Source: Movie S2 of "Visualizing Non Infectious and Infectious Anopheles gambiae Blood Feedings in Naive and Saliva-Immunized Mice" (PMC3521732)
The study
The authors use intravital video microscopy to watch female Anopheles gambiae mosquitoes bite anaesthetised mice, and histology to follow the skin afterwards. They compare infected and uninfected mosquitoes, and naive and saliva-immunized mice.

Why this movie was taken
It is part of the basic description of probing, the phase in which the mosquito seeks a blood vessel. A shaved flap of back skin, still attached along one side, is laid on a slide over an inverted microscope, and the mosquito, held in a small glass tube, bites through netting. A colour video camera records a single view; no fluorescent marker is described for this recording. The bundle of piercing mouthparts (fascicle) includes the labrum, which carries the food canal, two maxillae with toothed blades and two mandibles. Blood vessels in the skin can also be seen. The age and infection status of this mosquito, the immune status of this mouse, the frame interval and the scale are not given.

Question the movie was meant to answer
What do the individual mouthparts do, and how are they arranged, once they are inside the skin?

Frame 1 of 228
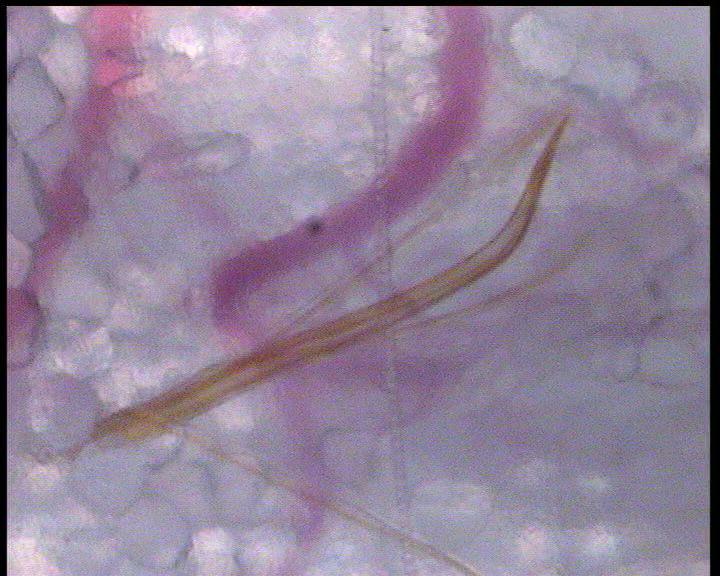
A female *Anopheles* is probing mouse skin for blood, and her fascicle is already deep in the tissue, among blood-filled vessels and rounded, closely packed cells that are probably adipocytes. With no fluorescent label, the tanned cuticle of the mouthparts and the haemoglobin in the vessels provide most of the contrast.

In mosquitoes generally, the labrum carries blood up its food canal, the toothed maxillae ratchet through tissue by alternate strokes, and the fine mandibles assist with piercing. The hypopharynx delivers saliva, which counters clotting, platelet aggregation and vasoconstriction. The labium stays outside, folded against the skin. Muscles in the head drive the stylets, and pumps there draw in blood once a vessel is found.

The recording asks whether these parts stay bundled or act separately inside skin. Here the thick main shaft, probably including the labrum, bends sharply near its tapered end, so it is flexible enough to be steered or deflected. Finer strands diverge on either side, probably maxillae or mandibles that have separated from it; another thin strand leaves near the opposite end, and could be a stylet or a hair. The shaft passes close to a large vessel, but I see no clear column of blood inside it. That fits searching rather than feeding, though one frame cannot show movement or vessel entry.

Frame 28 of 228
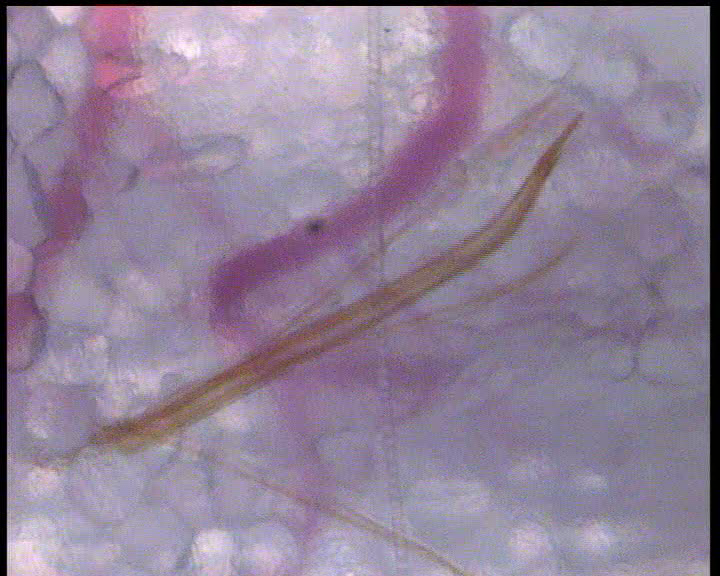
The mosquito is still probing, and she is now changing the shape of her fascicle rather than driving it deeper. The main shaft mostly keeps its sharp bend while the tip edges slightly forward and back, but the bend loosens and tightens again twice, once at the very start and once past the middle of the interval. It then opens a third time at the end, leaving the distal part much straighter. The vessels and surrounding fat-like cells barely move, so the tissue is not simply carrying the shaft along.

Stylets have no muscles of their own, so the bending probably comes from forces applied at the head and from parts sliding against each other, meeting tissue resistance. Straightening could be steering or elastic recoil as that resistance eases; these frames cannot separate the two.

The shaft tip also pulls clear of the fainter strand beside the large vessel, which largely stays put. That supports partly independent mouthparts, although the strand's identity remains uncertain. I still see no blood column in the shaft, which fits continued searching.

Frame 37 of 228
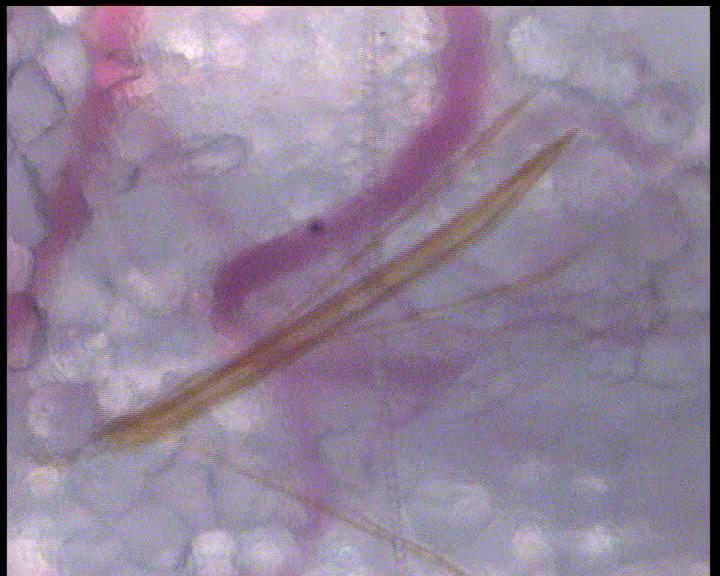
The mosquito flexes her fascicle once more, then releases it. The main shaft first bends more tightly, then opens progressively until its distal part is nearly straight. Its tip ends almost where it began, so this is repeated bending rather than deeper penetration. The middle of the shaft swings sideways far more than the tip, probably because tissue resists the tip while force from the head bows the shaft. Active steering could look similar, and the return to straight may be partly elastic.

The flanking strands change too. The one away from the large vessel loses much of its curve as the shaft straightens, while the one beside the vessel shifts and sharpens, probably partly through a change in depth. This weakens my earlier remark that the vessel-side strand stays put: the strands look separate from the shaft, but not mechanically isolated from it.

The vessels hold position. The straightened shaft shows a paler centre between darker edges, perhaps the labrum's canal, but no visible blood column, so she is probably still searching.

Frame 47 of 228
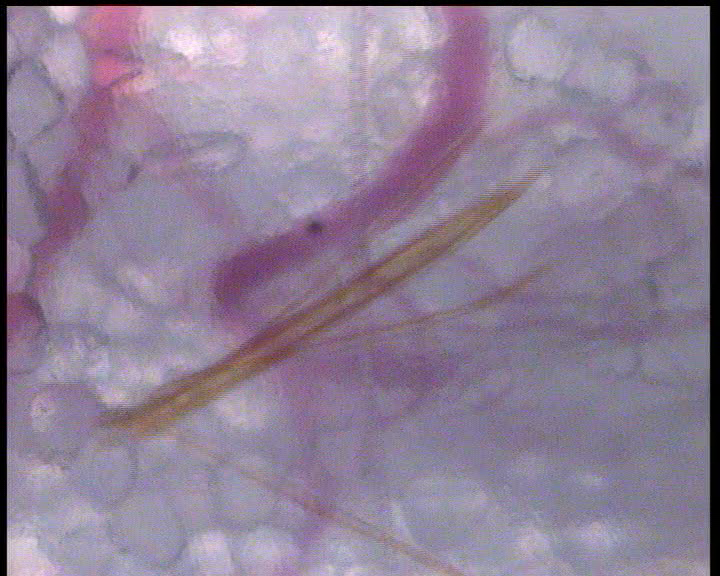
The mosquito is now pulling her fascicle partly back, a change from the bending in place seen earlier. Over the interval the shaft tip and the ends of both flanking strands withdraw toward the head by similar distances while the large vessel holds position. The retreat is not smooth: the nearly straight shaft drops back and nudges forward every few frames.

The vessel-side strand follows each of these nudges, so it is probably coupled to the shaft. The strand on the other side does not. It is drawn in when the shaft is furthest forward and runs out when the shaft drops back, most clearly in the first few frames. The head is therefore probably doing two things at once, hauling the whole fascicle back while sliding at least one stylet along the shaft. That is what a maxilla with its own muscles would do; I cannot yet see a second stylet taking the opposite stroke. In other recordings of mosquito probing, partial withdrawal precedes a fresh thrust in a new direction; whether that follows here remains to be seen.

The vessel-side strand now overlaps the large vessel's edge, but this may only be overlap in depth. I see neither leaking blood nor a blood column in the shaft, so nothing yet shows that she has cannulated it.

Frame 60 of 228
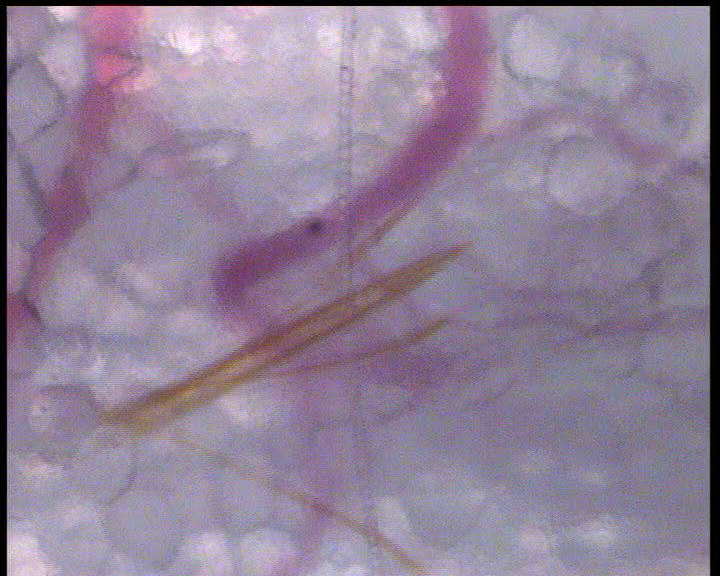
The mosquito keeps withdrawing her fascicle while one stylet slides rapidly along it. The shaft retreats in short steps with small forward nudges between them. The strand on the side away from the large vessel runs out and is drawn in again about every three frames, so it makes several strokes here, and it ends the interval drawn in. It tends to be out when the shaft drops back and in when the shaft is forward. A grip on tissue that suddenly gave way would hardly repeat so regularly, so this is probably a stylet driven by its own muscles in the head, most likely a maxilla, although its teeth are not resolved.

The vessel-side strand retreats with the shaft instead, sliding back along the large vessel's edge. That makes it less likely to be the opposite maxilla; a mandible or the hypopharynx would fit. The vessel keeps its outline and does not visibly leak, so their earlier overlap was probably in depth rather than entry. The shaft is straight, still without a blood column, and the forward nudges are too small to call a new thrust.

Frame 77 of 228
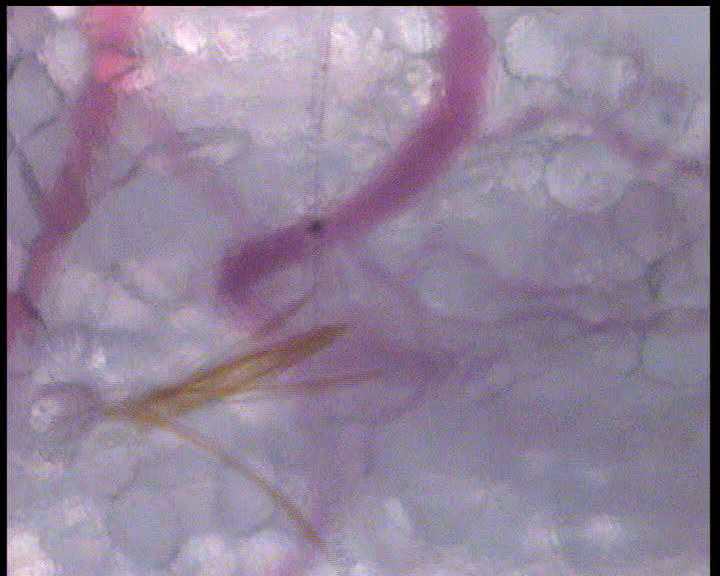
The mosquito keeps withdrawing her fascicle, and its parts continue to stroke as they come. The shaft and the vessel-side strand retreat together, quickly at first. The strand on the other side keeps running out and in about every three frames, roughly six strokes in this interval. Because the shaft retreats further overall, this strand's outward strokes now carry it well beyond the shaft's tip.

The thin strand diverging near the shaft's base also shortens toward it, and its free end comes into view. It too moves out and in at about the same pace. That rules out a passive hair and makes it a fourth mouthpart. Two stylets stroking at a similar pace, while the third strand moves with the shaft, suggests that these two are the paired maxillae.

The hair crossing the large vessel is carried toward the entry point, about a quarter as far as the shaft, while the vessel beneath holds still, so the withdrawing mouthparts probably drag the superficial skin with them.

The vessel-side strand has left the large vessel's edge, which shows no visible leak, further supporting overlap rather than entry. I see no blood column, so she is probably abandoning this track.

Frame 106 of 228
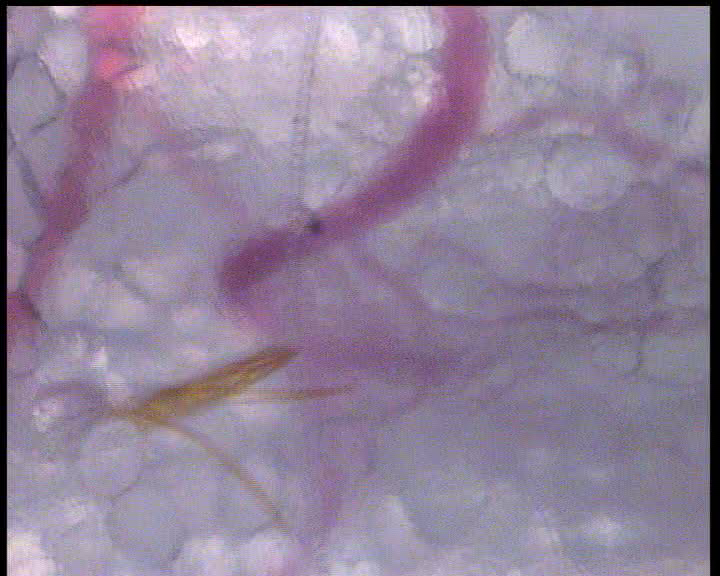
The mosquito keeps withdrawing her fascicle while two of its parts reciprocate steadily. The strand branching off near the base and the strand projecting beyond the shaft tip each run out and back about once every three frames, which makes some ten cycles in this interval. Passive tissue slip would hardly repeat like this, so head muscles are probably driving the stylets separately. The two strands share one rhythm but do not peak together: one reaches full extension about a frame, roughly a third of a cycle, from the other. They are therefore offset rather than strictly opposed. They may be the paired maxillae, though their teeth are not resolved.

The shaft joins the cycle with smaller strokes, tending to drop back as the basal strand extends and to move forward as it retracts. A published model of mosquito insertion has the labrum recede as a maxilla advances and advance as the maxillae pull back (PMC7376018). Here a similar counter-movement accompanies retreat.

The vessel-side strand slides back and closes against the shaft until it can no longer be told apart, suggesting the bundle is reassembling as it leaves. The large vessel is unchanged and the shaft shows no blood column, so these strokes accompany retreat, not feeding.

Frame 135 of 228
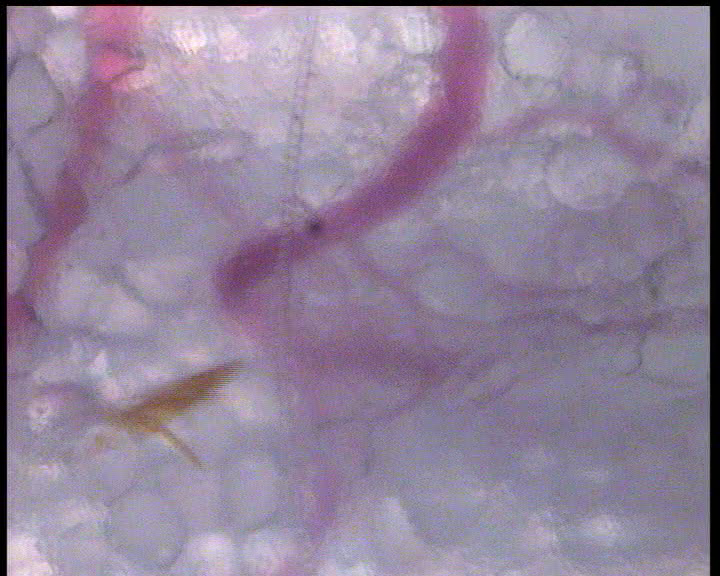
The mosquito keeps backing out of this track with the same rapid strokes, until the interval ends in a fast joint pull. The basal strand and the projecting strand each continue to run out and back once about every three frames, for nine or so cycles, with shorter reach as less of the fascicle remains in the tissue. The projecting strand is shortest while the basal strand is still extending, and it is out again as the basal strand draws in, so the two remain offset by about a third of a cycle. That steady offset is what paired maxillae worked by separate head muscles could produce, so it strengthens the identification.

The shaft drops back as the basal strand extends and moves forward as it retracts. Perhaps an extended blade braces against tissue while the rest slides past it, but the teeth are unresolved.

In the last few frames the slow retreat gives way to a much faster one. The shaft and basal strand come back together, with motion blur confirming speed, and the projecting strand is hidden at the final frame, probably drawn in alongside the shaft. The large vessel is unchanged and the shaft carries no visible blood column.

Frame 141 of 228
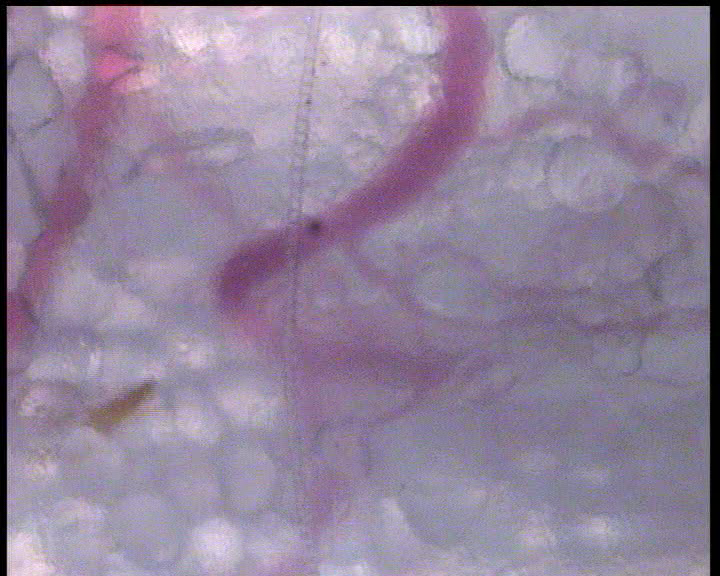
The mosquito pulls nearly all of the visible fascicle out of this track while two stylets take turns beside the shaft. The basal strand is extended first. It then pulls in as the shaft-side strand emerges, and this exchange repeats before both are drawn in, leaving only the shaft's pointed tip. The three-frame rhythm therefore continues right through the fast exit, and with so little fascicle left outside the bundle the exchange is easy to see. It favours paired maxillae driven by separate head muscles, although their teeth remain unresolved.

The shaft retreats in uneven steps, fastest as the shaft-side strand appears and almost still as it retracts. The stylets may brace against tissue during backing out, but they could equally be keeping up a probing rhythm while the head does the pulling.

The large vessel keeps its outline without visible bleeding, and no blood column appears in the shaft. She is probably leaving this track unfed; a new thrust has not yet begun.

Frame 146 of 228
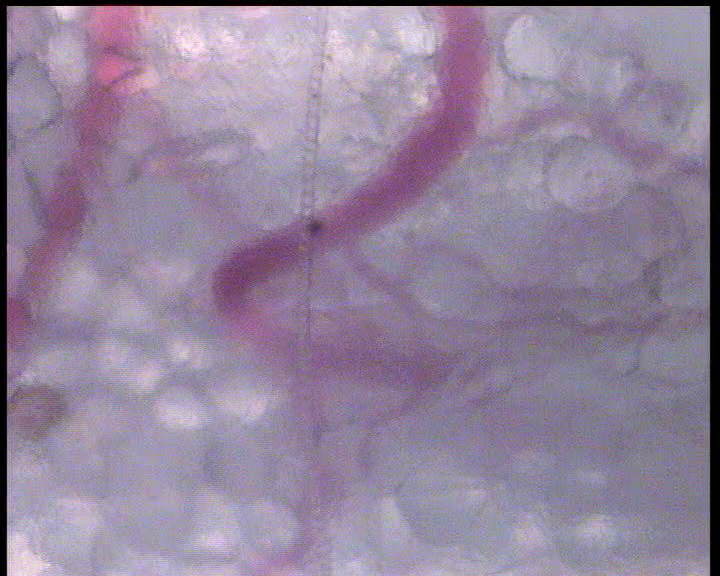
The mosquito finishes withdrawing her fascicle from the visible part of this track. The pointed tip is blurred by fast motion in the first step, fades to a faint trace over the next two, and is then gone. Neither maxilla-like strand clearly reappears, so the alternating strokes cannot be followed through this final exit, although the stylets could still be moving out of the focal plane.

The skin rebounds as she lets go. The hair crossing the large vessel springs back away from the entry point. The probable fat cells beside the old track move the other way, toward the entry point, and change focus. The larger vessels scarcely move, so the layers are sliding over one another, probably as the load from the mouthparts comes off or the skin is lifted.

As the tip disappears, a rounded patch beside the track, faint before, becomes smaller and darker. It is probably the bundled fascicle seen nearly end-on near its entry point, or the labium pressing on the skin. A small pool of blood is possible but less likely, since no bleeding was seen along the track. The larger vessels stay filled and keep their outlines, which supports an unsuccessful search here. The frames do not show whether she has left the skin or only pulled back before another thrust.

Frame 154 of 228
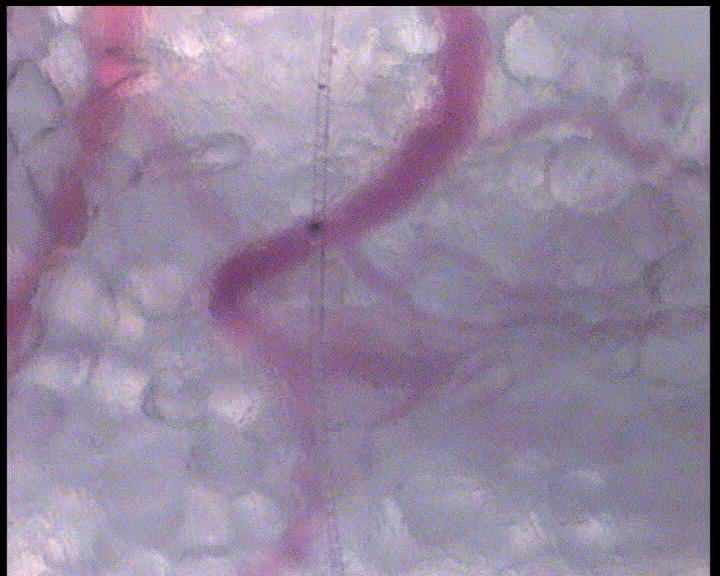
The mosquito now has no recognizable mouthpart in view, and no new thrust begins here. The brownish, rounded patch beside the old track stays dark at first, then pales and is gone by the end, without spreading or leaving a stain. That makes a pool of blood still less likely and fits part of the mosquito, such as the bundled fascicle or the labium, moving away from the skin. A change of focus could also hide it, so she may have left this site or only paused between thrusts.

The hair crossing the large vessel continues to move away from the entry point but slows with each frame, as elastic skin would when a pull is released. Around the fading patch the probable fat cells gain sharper borders, and one becomes clearly outlined. The tissue is probably settling back as pressure from the mouthparts lifts, although a change of focus may contribute.

The large vessel remains filled, with its bend and outline unchanged, and no haemorrhage appears nearby. Any finer damage or saliva left along the track would be invisible here.

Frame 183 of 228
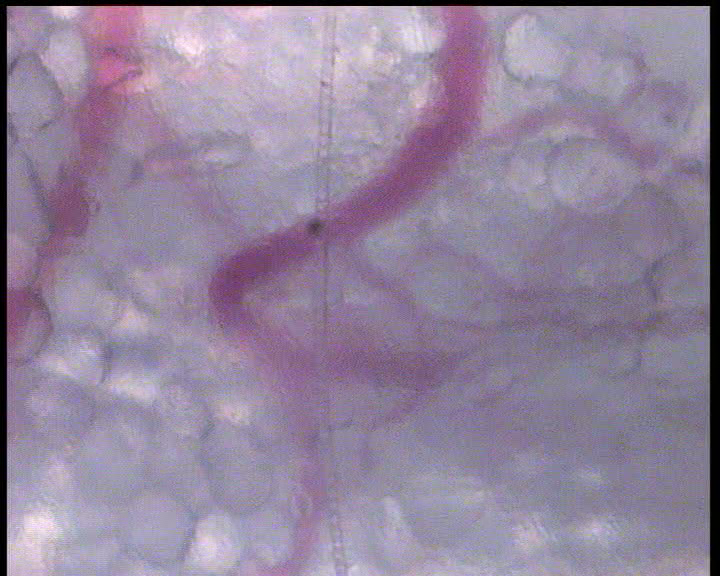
The mosquito stays out of view and starts no new thrust, while the skin she probed settles into a new resting position. The probable fat cells beside the old track shift slightly toward the large vessel over the first third or so of the interval, and several gain clear outlines while others lose theirs. They then hold almost still to the end.

The large vessel and the cells beyond it hardly move, so this is mostly local deformation rather than drift of the whole flap. A fast start that dies away fits soft tissue relaxing after a load is removed. The mosquito shifting her weight or labium just out of view could do the same, and the changing outlines suggest that depth changed too.

The long, straight strand crossing the large vessel stays put, and its ladder-like banding fits the medulla of a mouse hair, not a stylet. The vessels remain filled and no haemorrhage develops, so there is still no sign that this track breached a visible vessel.

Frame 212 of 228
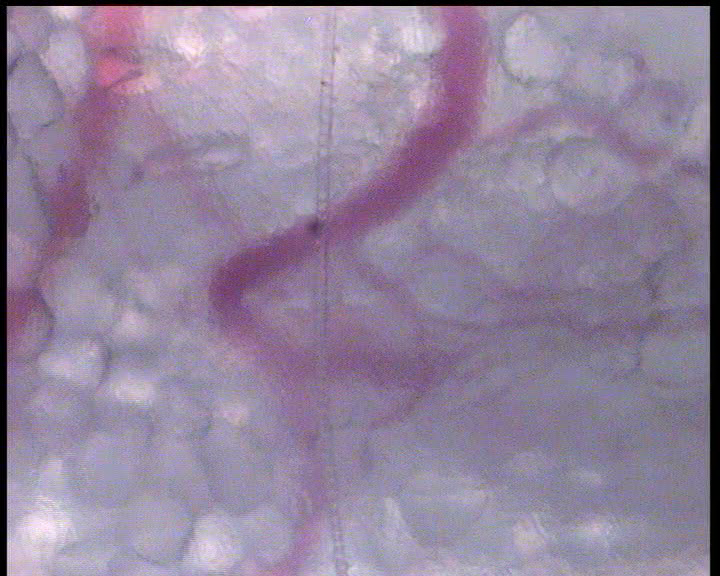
The mosquito remains out of view and makes no new thrust, and the probed skin is now close to rest. The probable fat cells beside the old track keep their positions relative to the large vessel apart from slight early movement, and the hair crossing the vessel does not move at all, so the rebound described earlier seems to have ended.

What remains is a slight change in depth: several of these cells lose surface texture and sharp borders, mostly late in the interval, while the fine vessels beyond the large vessel look the same. The skin beside the track may have risen or sunk slightly, or the observer may have refocused; nothing suggests that the cells themselves changed.

The large vessel keeps its bend, width and filling, and no blood collects around it. This extends the evidence that the search left no visible haemorrhage, though smaller injuries and any saliva left behind would not show. Unchanged filling cannot tell us whether blood is flowing, because individual red cells are not resolved.

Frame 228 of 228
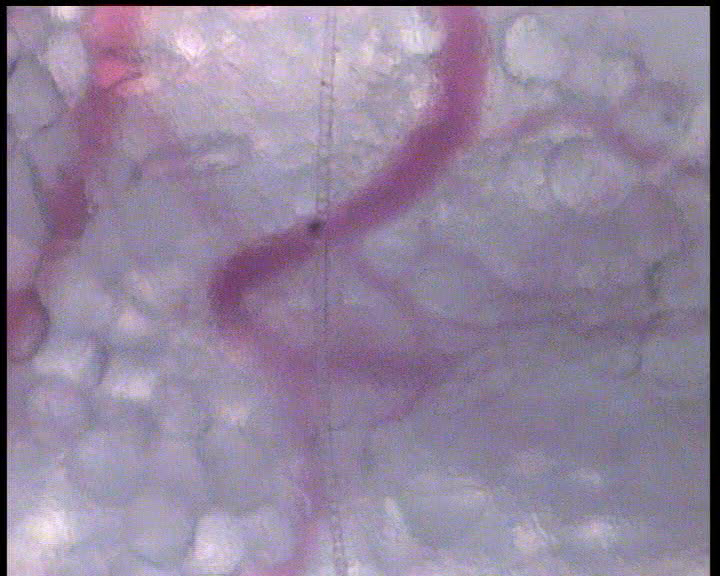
The mosquito does not return before the recording ends, and the probed skin stays essentially at rest. The probable fat cells beside the old track shift only very slightly and their outlines change a little, while the hair and the fine vessels beyond the large vessel keep their places and look the same. A small local change in depth, or a slight movement of the flap, is more likely than any further response of the cells.

The large vessel keeps its bend and filling, with no visible haemorrhage, so this remains most consistent with an unsuccessful search. Whether she left the skin or probed elsewhere is unknown.

On the movie's question, the mouthparts do not stay in one rigid bundle inside skin: the flexible shaft bends and straightens, while two slender stylets, probably the maxillae, splay from it and reciprocate in one steady rhythm during withdrawal, slightly out of phase with each other. A third strand moves with the shaft. The mandibles and hypopharynx could not be identified with confidence.

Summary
A female *Anopheles* searches skin for blood with slender cuticular stylets, driven from her head and bent against tissue. No frame interval is given, so times are frame numbers.
- Frames 1–37: Her main shaft, probably including the labrum, lies deep beside a large filled vessel. It bends and straightens repeatedly with little net advance, while three thinner strands diverge from it.
- Frames 37–77: She begins withdrawing. The vessel-side strand retreats with the shaft, but the strand on the other side already slides out and in along it, and the strand near the base is seen to do the same as its end comes into view.
- Frames 77–141: Withdrawal continues. The vessel-side strand closes against the shaft, while the other two reciprocate about once every three frames. From about frame 132 the retreat becomes much faster.
- Frames 141–154: The tip disappears, followed by a dark patch at the track's origin. The hair and the fat cells shift in opposite directions as the skin rebounds.
- Frames 154–228: Nearby probable fat cells move partly back, then settle. No new thrust follows.

I saw no blood column in the shaft and no haemorrhage, so this search was probably unsuccessful. In another recording from the study (Movie S3), probing leaves a large, obvious stain beside a vessel, so a comparable bleed would have shown here. I cannot tell whether she left the skin; in Movie S4 the mouthparts vanish and then reappear along a new direction.

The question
The movie answers this partly. Inside the skin, the mouthparts form a thick, flexible shaft with thinner stylets splayed around it, rather than one closed bundle. Frames 1 and 47 show this arrangement, with two strands flanking the shaft and a third leaving near its visible base. Frames 1–37 show the shaft bending. Frames 37–141 show stylets sliding independently, most clearly at 77–133, where two of them stroke through about twenty cycles with the same period. They are offset by roughly a third of a cycle rather than strictly opposed, and the shaft tends to drop back as the basal strand extends. This counter-movement resembles a published model of maxillae and labrum during insertion (PMC7376018) and supports paired maxillae, but no teeth are resolved and strand identity is uncertain after disappearances. The strand that moves with the shaft could be a mandible or the hypopharynx. Because this is mainly withdrawal, it says little about penetration or feeding.

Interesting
1. Stylets reciprocate during withdrawal, at a steady rate (frames 37–141). Each cycle lasts about three frames; if the interlaced video runs at the standard 25 frames per second, that is about eight strokes per second. The strokes may brace the bundle, free it from tissue, or simply continue a probing rhythm. I am confident of the movement and its period in frames, but not of its function or absolute rate. High-speed imaging with head-muscle recordings could compare insertion with withdrawal.

2. One stylet takes a very different path. The basal strand diverges widely from the shaft (frames 1 and 135), yet strokes in the same rhythm as the strand beside the shaft. It could explore or anchor, or tissue may have deflected it. I am confident it diverges, but unsure why or which stylet it is. Freezing mosquitoes mid-probe, then sectioning or micro-CT, could identify it. Intact skin would test for a flap effect.

3. The hair crossing the large vessel is dragged during withdrawal and springs back at exit. It moves toward the entry point from about frame 26 to 138, roughly a fifth as far as the shaft, and jitters with the stylet strokes. It reverses as the fascicle leaves and recovers a little over a third of its shift by about frame 160, slowing as it goes, while the vessel holds almost still. The mosquito probably shears superficial skin over deeper layers, though a loose hair could simply be pushed. I am confident of the shift and its timing, not the cause. Tracking beads at several depths would test it.

